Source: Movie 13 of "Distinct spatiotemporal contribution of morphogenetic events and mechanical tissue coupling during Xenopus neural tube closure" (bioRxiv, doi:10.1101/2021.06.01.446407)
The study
The authors film living Xenopus laevis embryos during neural tube closure, track single cells, and disturb cell behaviours in the neural plate or the surface ectoderm to learn what each contributes and when.

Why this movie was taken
It is a loss-of-function test. Shroom3, a known regulator of apical constriction (shrinking of a cell's outer surface), was knocked down by injecting a morpholino into the dorsal blastomeres at the 4-cell stage, to target the neural plate. This is a zoomed region of the caudal neural plate from a longer recording (Movie 10), starting at the time when closure is normally complete in control embryos. Signal is shown dark on light and outlines cells; the marker is not stated for this movie. Coloured dots are tracking marks added by the authors, one colour per followed cell: a larger group (left) and a group of four (right), in one view. Confocal, 3 min between frames; 20 frames, so about 57 min if none were skipped. No clock or scale bar; orientation is not labelled.

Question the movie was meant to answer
How do caudal neural plate cells, their positions and their neighbour contacts behave at this late time when Shroom3 is reduced?

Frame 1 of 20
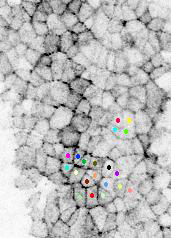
The caudal neural plate is an epithelial sheet whose cells must both reshape and rearrange to make a tube. In other work, Shroom3 recruits Rho kinase to apical junctions, where myosin II contracts the actin belt. This shrinks each cell's outer surface and wedges the cell, helping to bend the plate and raise the folds. Alongside this, cells exchange neighbours, with some junctions shrinking and new ones growing, so that the plate narrows and lengthens. Surface ectoderm flanks the plate and is mechanically coupled to it. Knocking down Shroom3 asks what rearrangement can still achieve when constriction is weakened.

At a time when control embryos have closed, these cells still lie exposed as a broad, continuous sheet, with no clear fusion seam in view, as expected if closure is delayed or failing. Many cells keep wide polygonal surfaces among smaller ones, so apical size is uneven; without a control or scale bar, one frame cannot show how much constriction was lost. Outlines are also stronger around some cells, perhaps from uneven marker levels or depth rather than contractility. The followed cells form two compact patches, one of four closely grouped cells, giving a starting map of contacts. Whether those contacts persist will reveal any intercalation.

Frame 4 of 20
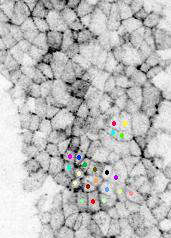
The plate is still remodelling rather than stalled. Over about 9 min the two followed groups draw closer across the tissue, while the larger group narrows by about 7% and lengthens by about 5% at right angles, a pattern consistent with modest convergent extension, although tissue rolling under the objective could contribute. The group of four stays together, but its more widely separated diagonal pair approaches by roughly a seventh, as expected early in a neighbour exchange; no exchange is complete.

One followed cell at the edge of the larger group has probably divided. It is a single broad cell through the third frame, and in the fourth it is replaced by two adjacent cells carrying the same tracking colour. Division would add cells and a new junction, so new contacts here need not mean intercalation.

Just beyond this group, an unmarked rounded cell probably divides too: by the second frame two smaller cells lie obliquely within its former outline. The one nearer the group then narrows as its outline darkens, so some constriction, or tilting into a fold, may follow the division.

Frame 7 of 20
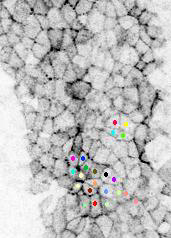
The followed plate cells are now converging, even with Shroom3 reduced. Over about 9 min the larger group narrows by roughly an eighth, cells on its two sides drawing together, while its length at right angles grows by only about 4%. Narrowing without matching elongation suggests that the exposed surface is also shrinking, through residual constriction or cells tilting inward. Stronger outlines and a small cell just beside the group that becomes a tapered wedge fit either.

The group of four keeps its overall size but not its arrangement: the pair that began farther apart and the pair that began closer are now equally spaced, as expected midway through a neighbour exchange.

Two more cells divide. A followed cell at the far edge gives way within 3 min to two same-coloured marks, which then move slightly apart. Beside the group of four, a tall unmarked cell near the plate border is replaced by two cells stacked along the plate, so this division adds length rather than width.

Toward the large, pale, probably surface ectoderm cells, junctions become a thicker, more continuous boundary. This could be a contractile border or a deepening fold.

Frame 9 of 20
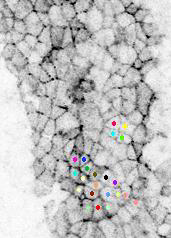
The plate is still converging, and its narrowing is now more nearly matched by elongation. Over about 6 min the larger group narrows by roughly 4–7% and lengthens by about 4%. Both borders of the plate also move inward, and in its middle the exposed width falls by 6–8%, so this is probably tissue-wide convergence, although tilting at the edges could contribute. The closer balance fits cell rearrangement, with less surface loss than in the preceding minutes. In the group of four, the pair that began farther apart is now clearly the closer one, so its neighbour exchange is progressing.

In mid-plate, one unmarked, strongly labelled, rounded cell pinches in two. Within 3 min it takes a dumbbell shape, and then two smaller cells lie obliquely within its former outline, one with a patchy border. This is probably division: each daughter exposes a smaller surface, so small cells here need not be constricting ones.

The thick boundary beside the surface ectoderm becomes thinner and more broken even as it moves inward, which weakens my suggestion of a stable contractile border.

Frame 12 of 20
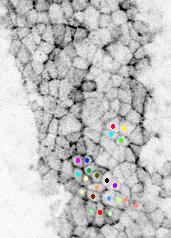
Convergent extension continues with Shroom3 reduced, and over these 9 min the plate becomes clearly slimmer. Both of its borders move inward, cutting the exposed width by roughly 7–8%, while the larger group narrows by about 5–6% and lengthens by 6–8%. The lengthening is spread over the interval, so a single tilt or focus step is unlikely to explain it.

Within the group, cell rows pull apart along the plate at its lower end while the lowest row keeps its side-by-side spacing. One cell of that row is now narrow and stretched along the plate, so shape change probably contributes alongside rearrangement. The group of four holds its new arrangement, with the formerly distant pair still the closer one, and does not narrow this time, so convergence is uneven.

In mid-plate, the two probable daughter cells stay in the sheet side by side, one of them small and sharply outlined. Division thus leaves small exposed surfaces here; any additional constriction is possible but not shown.

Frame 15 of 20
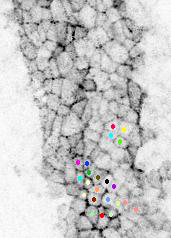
The plate keeps converging with Shroom3 reduced, but over these 9 min narrowing again outpaces lengthening. Both borders move inward, and the core of the larger group narrows by roughly 8–9%, fastest in the first 3 min, while its length grows by only 1–2%. Neighbours near its lower end draw together side by side as cells on its flank separate along the plate, consistent with continuing rearrangement. Cells tilting inward or losing some surface probably account for the rest. The group of four stays together and lengthens by about a tenth with little narrowing.

Two cells at the lowest followed row probably divide. In the second half of the interval, a tall unmarked cell flanking the row is replaced by an upper and a lower cell, and 3 min later the broad followed cell at the row's other end is split by a thick new junction across it. The two followed cells between them remain tall wedges, so the row as a whole has not constricted. Both divisions place daughters one above the other along the plate, which would favour length over width. The small mid-plate daughter cell shows no lasting further shrinkage.

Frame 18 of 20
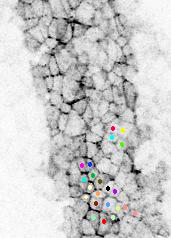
The plate keeps converging with Shroom3 reduced. Over these 9 min its borders move inward steadily, cutting the exposed width by roughly 8–14%, and the core of the larger group narrows by about 8%, mostly midway through. Its length grows by no more than about 4%. The steady advance of the borders favours ongoing tissue movement over a focus jump, but narrowing clearly exceeds lengthening, so surface loss or tilting probably contributes. Some followed neighbours still separate along the plate as others close side by side. In the group of four the upper pair draws together while the lower pair spreads, which carries the initially closer diagonal pair still farther apart.

Constriction appears patchy. The small mid-plate daughter cell becomes slightly narrower, and a small, heavily outlined cell surface emerges at one plate border. In mid-plate, a junction running obliquely across the tissue thickens and straightens without shortening; this could reflect tension, but also overlapping membranes, and it is not a collapsing contact. In the lowest followed row, the thick junction across the recently divided cell persists, and the neighbouring wedge-shaped cells do not shrink together.

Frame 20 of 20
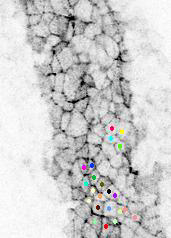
The plate is still converging and extending as the movie ends. Over these 6 min the larger group narrows by only about 2–4% and lengthens by about 5%, so its own change is nearly balanced. The exposed plate nearby narrows faster, by about a tenth, so its outer cells are probably turning into the folds as well as being drawn inward. Two followed neighbours near one flank move together by roughly a quarter to a third, whereas cells along the group's long axis separate, which fits continued rearrangement.

The group of four stays intact. Its two initially distant cells now appear to touch, while the two that began closer lie on opposite sides of that contact, the arrangement expected after a neighbour exchange.

A tapered cell at the plate border narrows with little loss of length, so it is probably squeezed or turning into the fold. The small mid-plate daughter cell stays about the same size. The thick oblique junction thins without shortening, so its earlier strength was transient, not a step toward collapse.

The plate remains exposed, with no fusion seam visible. Reduced Shroom3 has therefore not abolished tissue narrowing, but how much Shroom3 normally adds requires the control.

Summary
The caudal neural plate can narrow by rearranging its cells or by shrinking their outer surfaces, a step Shroom3 normally promotes. In this knockdown, the plate converged and extended throughout but did not close. From 0 to 57 min it lost about two-fifths of its exposed width or slightly more. The larger followed group narrowed by a little over 40% and lengthened by about 30%, so its footprint shrank by roughly a quarter. Rearrangement and cell elongation therefore account for much of the change, but surface loss, tilting into folds, or both must add to the narrowing.

The group of four rearranged. Its initially distant diagonal pair approached by a quarter while the initially closer pair separated by a third. The two distances became equal at 15–18 min and then reversed, and by the end the approaching pair appears to touch: a probable neighbour exchange.

Cells also divided. Three followed cells probably did so (6–9, 9–12 and 39–42 min), as did at least four unmarked ones (0–3, 12–15, 18–21 and 36–39 min). Several small cells are therefore new daughters rather than constricted cells, and broad cells remained to the end.

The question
Largely answered for positions and contacts. With Shroom3 reduced, caudal plate cells remain exposed and cohesive, yet still move toward each other across the plate and apart along it (frames 1, 7, 12, 15 and 20). Neighbour contacts are not fixed: the group of four passes through an equal-spacing stage near frame 7 and ends with reversed neighbours, although the shrinking and growing junctions are too faint to follow continuously. This agrees with X. tropicalis mosaic mutants, where posterior cells lacking Shroom3 made a normal number of neighbour exchanges but oriented junction shrinkage less precisely (PMC9010020). The authors describe a control in which exchanges accompany extension but not the later constriction; these cells, by contrast, keep rearranging at a stage when controls have closed. The movie cannot show whether rearrangement is slower than normal, how complete the knockdown is, or whether failed constriction causes the delay. Those need a stage-matched control, area measurements and rescue.

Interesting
1. Small, strongly outlined cells lie beside broad ones (frames 12–20). Some are recent daughters, and normal Xenopus plates also mix constricted and expanded cells (PMC10733383), so this unevenness need not mean mosaic knockdown or Shroom3-independent constriction. Confidence is moderate for the unevenness and low for its cause. Test with a morpholino lineage tracer, Shroom3 staining and live myosin, measuring surface area cell by cell.

2. At least seven cells probably divided while the tissue converged, and three of them (at frames 6, 14 and 15) left daughters stacked along the plate. Division could lengthen the plate directly, loosen contacts and aid exchange, or simply add cells. Confidence is fairly high for division and low for function. Test with nuclear and spindle markers, and compare elongation and exchange rates after blocking mitosis.

3. A thick oblique junction in mid-plate straightened by frame 18, then thinned by frame 20 without shortening, and the border beside the ectoderm also thickened transiently. These could be tension pulses or overlapping membranes in a fold. Confidence is low. Test with myosin and membrane imaging in depth, and laser cuts measuring recoil at thick and thin stages.

